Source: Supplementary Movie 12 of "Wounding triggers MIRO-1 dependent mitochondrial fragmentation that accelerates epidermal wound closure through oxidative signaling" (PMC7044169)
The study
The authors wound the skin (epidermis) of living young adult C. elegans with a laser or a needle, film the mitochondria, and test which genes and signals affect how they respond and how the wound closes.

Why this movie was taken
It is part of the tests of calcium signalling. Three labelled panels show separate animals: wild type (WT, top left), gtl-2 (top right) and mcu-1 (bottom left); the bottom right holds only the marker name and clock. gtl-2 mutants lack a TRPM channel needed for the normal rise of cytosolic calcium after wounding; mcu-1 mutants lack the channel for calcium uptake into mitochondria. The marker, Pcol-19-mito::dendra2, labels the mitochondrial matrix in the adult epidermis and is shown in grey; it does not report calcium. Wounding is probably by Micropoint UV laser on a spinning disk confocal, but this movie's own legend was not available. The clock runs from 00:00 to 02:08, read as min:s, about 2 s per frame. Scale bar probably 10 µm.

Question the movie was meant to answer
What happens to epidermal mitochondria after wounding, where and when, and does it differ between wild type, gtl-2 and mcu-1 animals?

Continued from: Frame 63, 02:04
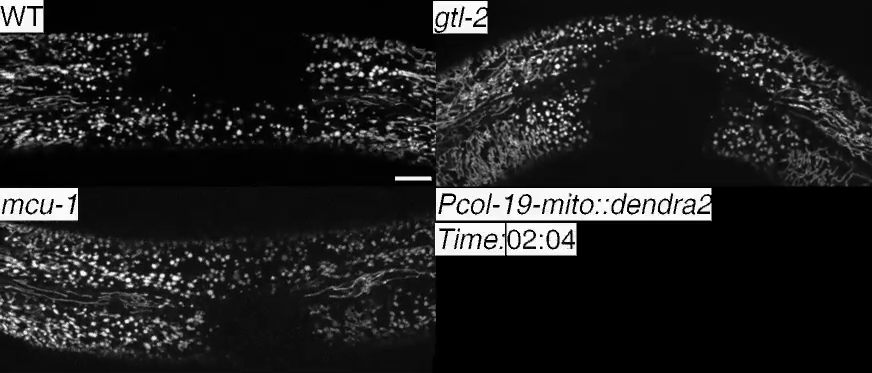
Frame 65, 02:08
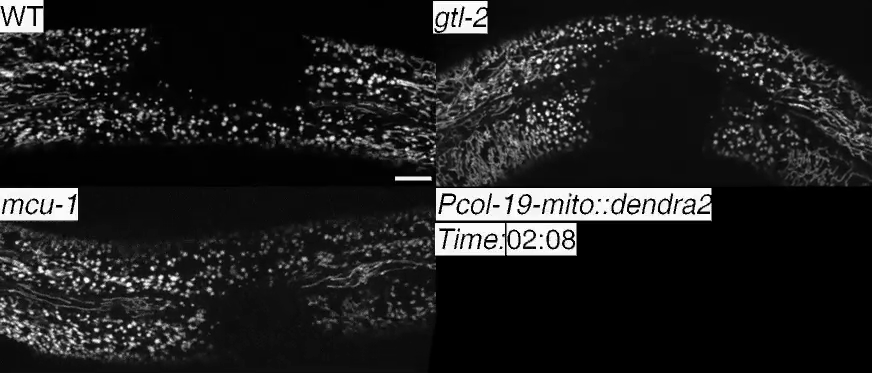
The injured epidermis ends the movie still largely fragmented near each wound, with no closure two minutes after wounding. *mcu-1* bends more deeply and its upper edge dims within the last 2 s, probably as the body rolls out of focus. Wild type flexes slightly, and its spheres, distant rods and tubules keep their arrangement.

Apart from its surviving lengthwise tubules, spheres or short rods fill most of the visible flanks in *mcu-1*, so its final state is nearer wild type than *gtl-2*, where intact network begins close to the rim. *gtl-2* also has a wider dark zone than *mcu-1*, so a smaller wound does not readily explain its restricted response. The pattern favours a cytosolic calcium rise driving the spread, with MCU-1 dispensable. That is not the same as matrix calcium being dispensable: in other work, wounded *mcu-1* epidermis takes calcium into its mitochondria by another route after about 30 s (PMC13655164). Calcium could instead act from outside the mitochondrion through the outer-membrane sensor MIRO-1, which other work finds is needed for the spread while DRP-1 is not (PMC9712903). One animal per genotype and no calcium readout leave this as inference.

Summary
The adult epidermis is largely one syncytium, so a wound can signal through shared cytoplasm. At 00:00-00:08 its mitochondria formed stable tubular networks in all three animals. At 00:10 each lost its network across a zone roughly 30-40 µm wide, through destruction, defocus or bleaching; in wild type the margins also sprang apart by about 10 µm, but hardly moved in *gtl-2*. By 00:12-00:16 mitochondria at every margin were rounding up, and wild type was also fragmenting far from its wound. In *mcu-1*, rounding began at the rim, swept out to about 30 µm by 00:30-00:46, then continued on the opposite flank past 01:26. *gtl-2* kept intact network beyond a rim roughly 15-20 µm wide that thickened only slightly.

From about 00:54 to 01:38, distant wild-type fragments drew out again into longer rods while those near the wound stayed round. Muscle probably flexed wild type and *mcu-1*, carrying the mitochondria along. No hole closed by 02:08.

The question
Partly answered. Wounding turns tubular mitochondria into rods and spheres within seconds, first at the margin (00:10-00:16). Wild type responds at a distance almost at once, *mcu-1* over the next half minute or more, and *gtl-2* only near the wound (to 02:08). This supports GTL-2-dependent cytosolic calcium promoting the spread, with MCU-1 not required. Rim rounding needs neither channel. Matrix calcium is not excluded, because wounded *mcu-1* epidermis takes it up late by another route (PMC13655164). Limits are one animal per genotype, unequal wounds, body movement and no calcium readout; the *gtl-2* tissue also recoiled least, so stretch is a possible confound. The movie cannot identify the machinery, though other work finds the spread needs MIRO-1 and not DRP-1 (PMC9712903), and it cannot address repair.

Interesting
First, some lengthwise tubules survive beside spheres, clearest in *mcu-1* at 00:30-02:08. They may lie in the seam, a separate syncytium, or be specially anchored. Their survival is clear, but the reason is a guess. A seam-membrane marker with calcium imaging would test it.

Second, *mcu-1* rounds distant mitochondria later than wild type (compare 00:16, 00:30 and 00:46). The delay resembles the late matrix calcium uptake reported in wounded *mcu-1* animals (PMC13655164), so matrix calcium might set the pace. The delay in this animal is clear, its cause is not. Matched wounds in many animals, with cytosolic and matrix calcium sensors and a measure of tissue stretch, would separate these.

Third, fragments have different fates. Far from the wild-type wound, dots link back into rods (00:54-01:38), by re-fusion or because pearls were never fully severed; beside the *mcu-1* hole, clean spheres turn irregular and dim (00:46-01:38), perhaps collapsing or reconnecting. Confidence is moderate for the shape changes, since body roll could contribute, and low for the cause. Photoconverting one sphere would test continuity, a membrane-potential dye would test fusion competence, and *fzo-1* mutants would test fusion.

